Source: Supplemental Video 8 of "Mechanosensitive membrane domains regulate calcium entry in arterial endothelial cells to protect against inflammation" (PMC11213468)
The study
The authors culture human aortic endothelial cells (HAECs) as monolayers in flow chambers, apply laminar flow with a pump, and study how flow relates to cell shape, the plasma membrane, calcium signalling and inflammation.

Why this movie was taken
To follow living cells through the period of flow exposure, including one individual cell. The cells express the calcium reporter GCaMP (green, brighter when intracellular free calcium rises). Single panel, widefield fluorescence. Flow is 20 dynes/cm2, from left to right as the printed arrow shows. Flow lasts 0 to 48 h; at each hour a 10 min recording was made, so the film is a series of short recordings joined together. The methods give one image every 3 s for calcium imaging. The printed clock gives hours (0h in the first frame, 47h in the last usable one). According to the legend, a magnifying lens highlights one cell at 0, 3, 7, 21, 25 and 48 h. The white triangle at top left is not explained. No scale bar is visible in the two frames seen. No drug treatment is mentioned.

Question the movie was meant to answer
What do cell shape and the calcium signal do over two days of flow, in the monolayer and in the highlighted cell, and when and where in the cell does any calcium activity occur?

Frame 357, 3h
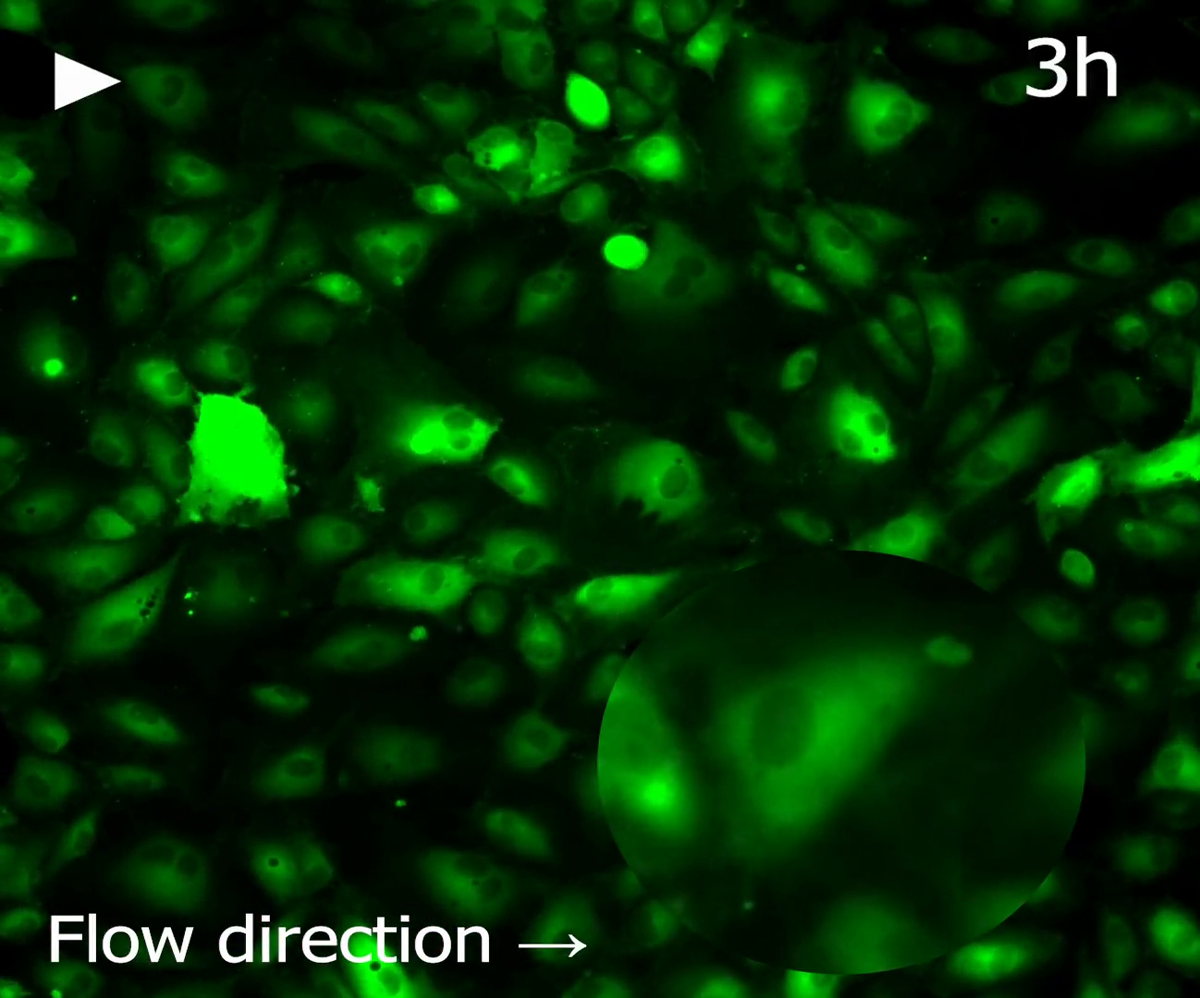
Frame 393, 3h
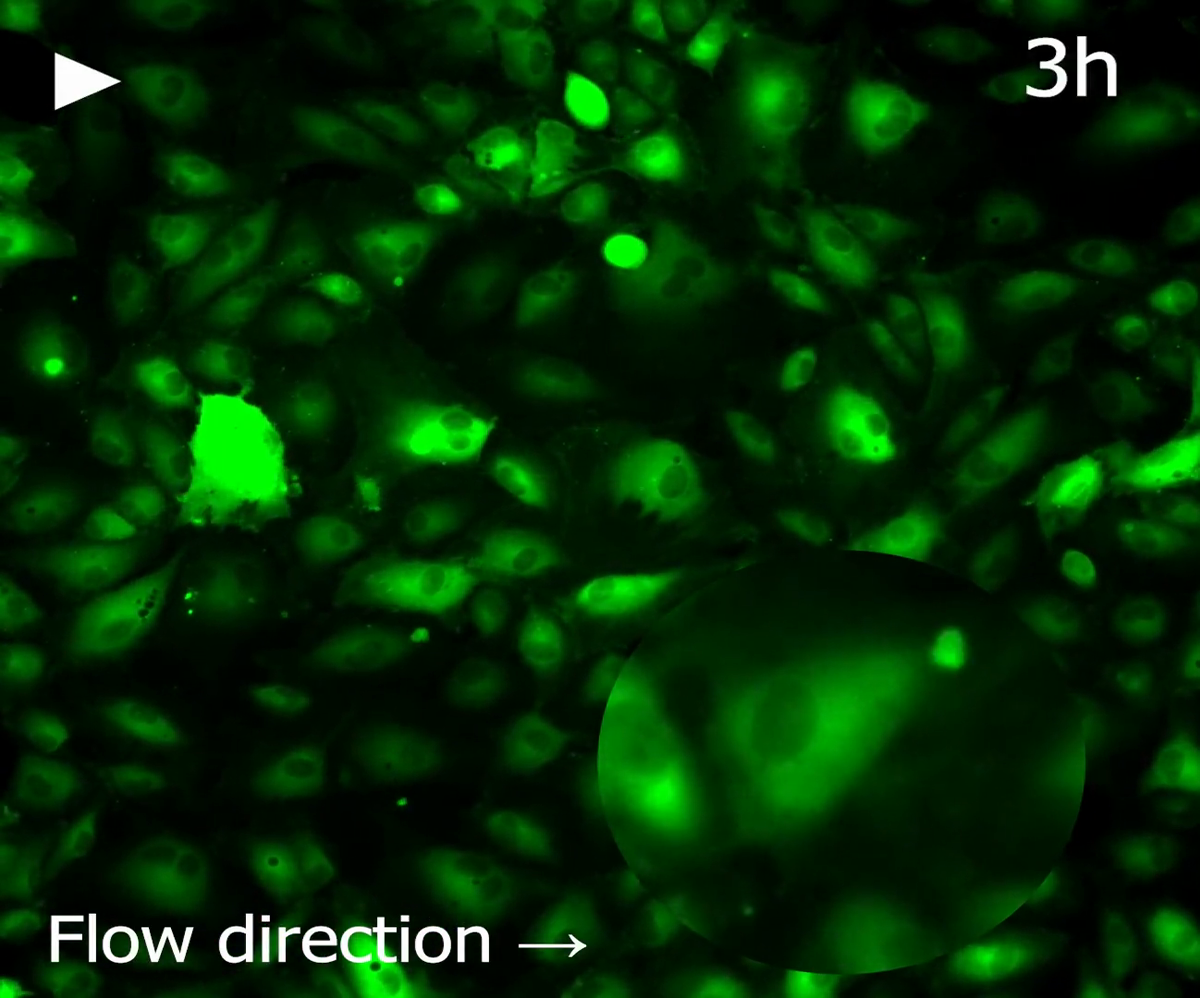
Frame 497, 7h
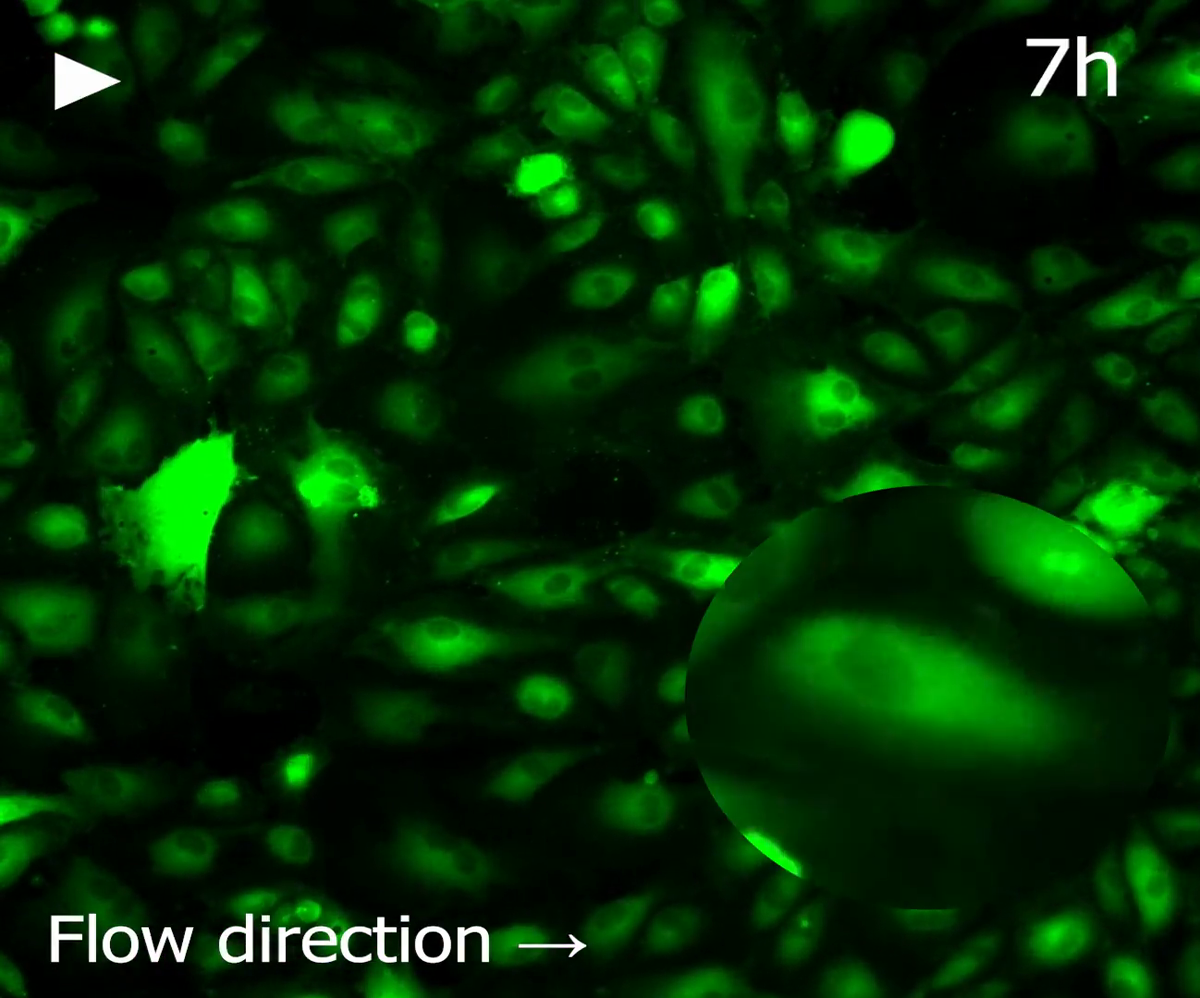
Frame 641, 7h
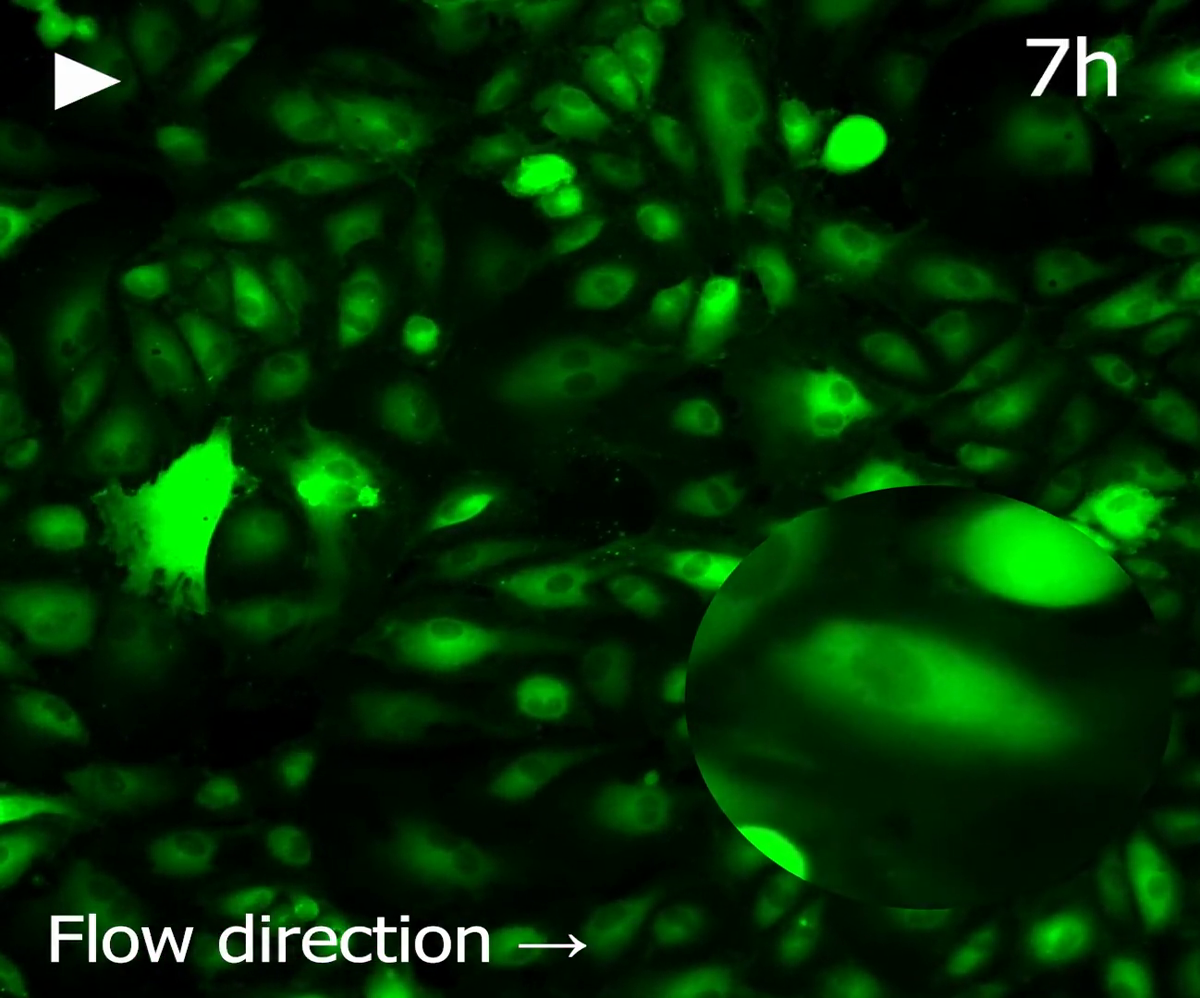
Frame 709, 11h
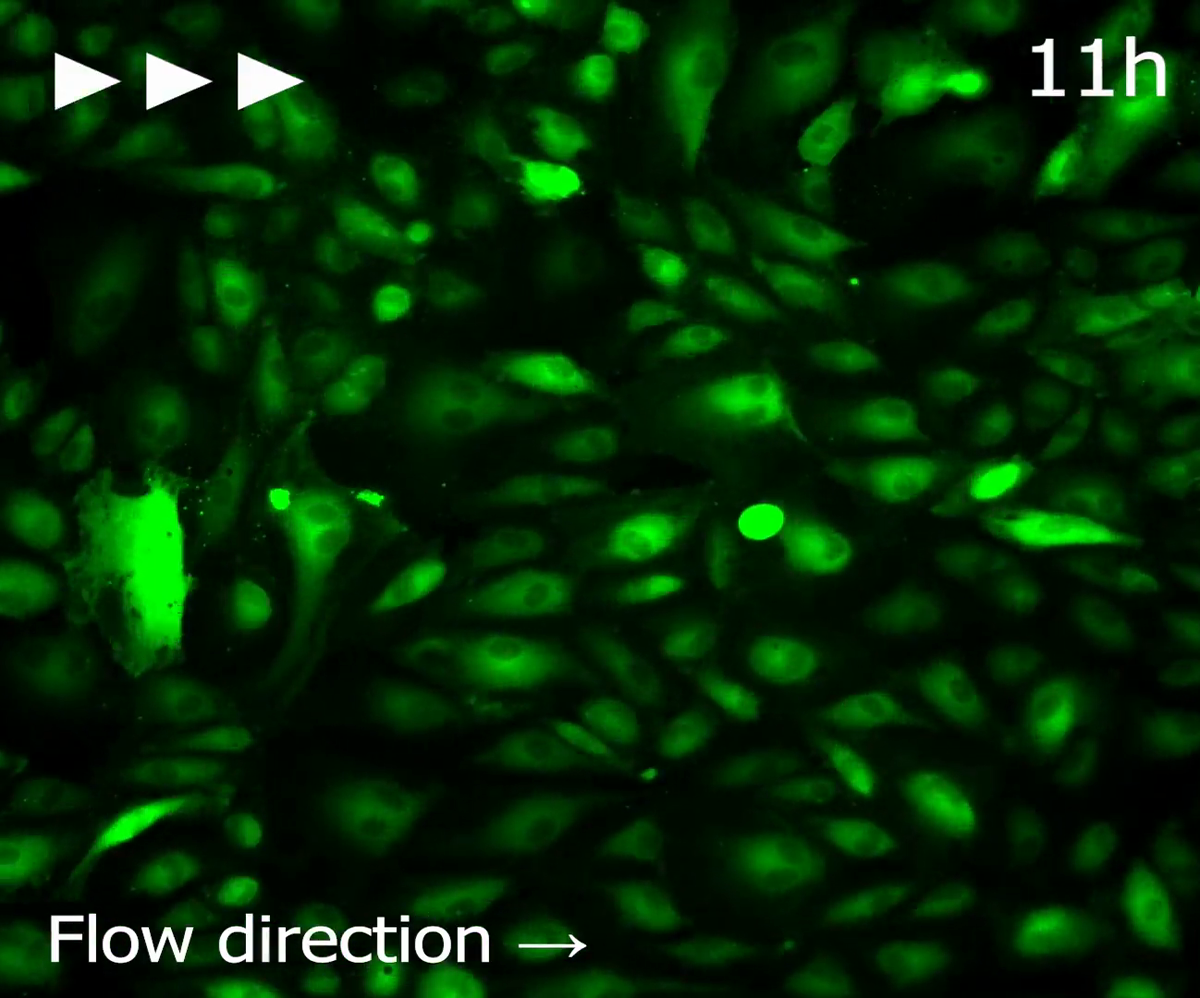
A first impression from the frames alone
The calcium site may follow the cell's own rear rather than the side facing downstream. Seen: at 3 h the highlighted cell has its nucleus and broad end upstream and a process pointing downstream, most of the layer is shifting downstream, and calcium surges in the upstream half. At 21 h the labelled cell has a broad upstream end, a nucleus at the base of a downstream tail, most cells move upstream, and the downstream tip fires. Inference: the active site changed side together with nuclear position and direction of movement, so in both cases it could be the rear. The alternative is two unrelated events: a near-global surge and a small tip event. Identity between 8 and 21 h is not secure, and the early shift may be passive.

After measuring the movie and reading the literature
Calcium at the cell rear: one cell, unproven
In one artery-lining cell an early calcium surge was strongest at the end the cell was pulling in, and at 21 hours calcium flickered at its downstream tip, but tests on other cells in two movies disagreed on whether early calcium follows a cell's own rear.

What could not be done comes first. The decisive test, reversing flow on aligned cells, is in none of the movies, and the best substitute, relating early calcium to each cell's direction of travel, gave conflicting answers.

The events themselves are real, in one cell. At 3 h the cell brightens for about two kept frames, roughly fourfold at its lower, upstream-pointing end and 1.3-fold at the downstream process. A neighbour brightens in the same frame, while the left neighbour and the outside field do not. So it is a shared, nearly whole-cell surge, not a display flash. At 21 h two small events sit at the end of the downstream tail. The reader was right about this cell's movement: its nucleus was moving downstream and its lower end was already retracting before the surge; by 21 h it moved upstream. The claim that most of the layer moved downstream at 3 h is not borne out in that recording (17% of tiles down, 14% up). That the 3 h and 21 h cells are the same rests on the authors.

Does the rule hold for other cells in this movie and Video 7? Scoring which side of each calcium patch ends abruptly, with repeat sites merged, shows no preferred side early (14:18 at 0-1 h; 11:14 at 3-7 h) and a downstream preference at 21-25 h (10:1) and, more weakly, 46-48 h (14:5, p=0.064). Early tips are at the rear of travel in 13 of 26 and 9 of 17 sites, and 7 of 15 when I judged images blind. But a skew score that uses both directions puts 17 of 23 sites at the rear at 3-7 h (p=0.035), a lean that fades when only clearly asymmetric patches are kept (9 of 13). None of these scores is strong enough to decide, and blind scoring did not pass its late control (2 of 4). After alignment the rear and the downstream end are the same place, so later events cannot separate the two ideas.

The paper already displays both events in Supplemental Figure 3E and describes early location as sporadic until the cell elongates. Its Figures 3 and 4 show that oscillations need flow and that one cell elongated without flow was silent. Rear calcium with caveolin in migrating endothelium is published.

My reading is coincidence between an early shared surge and a later downstream oscillation, at about 65%; the rear rule stays possible at about 20%. Cause and mechanism are untested.

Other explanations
1. Calcium site follows the cell's own rear (about 20% as a rule in these two movies). For: both active ends of the highlighted cell were rears, and the 3 h end was retracting before the surge; 17/23 by skew at 3-7 h. Against: 9/17 by edge score and 7/15 by blinded eye; shared surge with the neighbour; uncertain identity. At 21-25 h rear and downstream are the same end, and shuffling motion within clips gives the same counts, so those events cannot separate the ideas.
2. Retraction or a local signal shared by two neighbours triggered the 3 h surge (about 35%, for this event only; compatible with the main reading). For: same-frame neighbour surge, retraction from 72 to 87 px around it. Against: the earlier step at frame 321 was not followed at once by a surge. Never tested.
3. Thin-end geometry inflates the 3 h gradient (about 40% that it contributes): the low baseline there gives high ratios; the absolute rise is similar in the broad body (inference).
4. Splice, flash or lens artefact (<5%): outside field unchanged and the authors' panel shows the same patches.

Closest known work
Nearest opened: PMC10463847. Scratch-migrating mesenteric endothelial cells have calcium highest at the rear, with Cx43 and caveolin-1 moving there. Same: endothelial rear calcium with caveolin. Differs: wound, no flow, no change of side. It cites Isshiki et al. 2002, 'Sites of Ca2+ wave initiation move with caveolae to the trailing edge of migrating cells' (title only; not opened), the same general idea.
PMC11213468 (source, opened): sporadic early, downstream late; no migration analysis.
PMC3798183 (opened, passages): flow pushes nuclei downstream and polarises cells against flow; no calcium in those passages.
PMC6863396, PMC11509677 (openings only): caveolae at the rear of migrating cells. PMC4895482 (opening only): flow-induced endothelial polarity is reversible.
Left as new: only the untested suggestion that under flow onset the site changes side when travel reverses.

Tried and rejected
Event position against segmented centroid: failed its positive control (25:26 at 46-48 h), thin tails lost. Variance by cell thirds: no median bias late either, so not used as a negative. Edge score: passes at 21-25 h (10:1), only marginally at 46-48 h after merging repeats (14:5, p=0.064). Blinded eye scoring: only 15 early and 4 late tiles judged of 48; the late control was 2 downstream, 2 upstream, so it is not validated. Skew score: many thresholds, no correction for multiple tests. A check and a check stopped on code errors. Some early detections are debris or ruffles. Only every 4th frame was available, so the first site of the 3 h surge is not resolved.

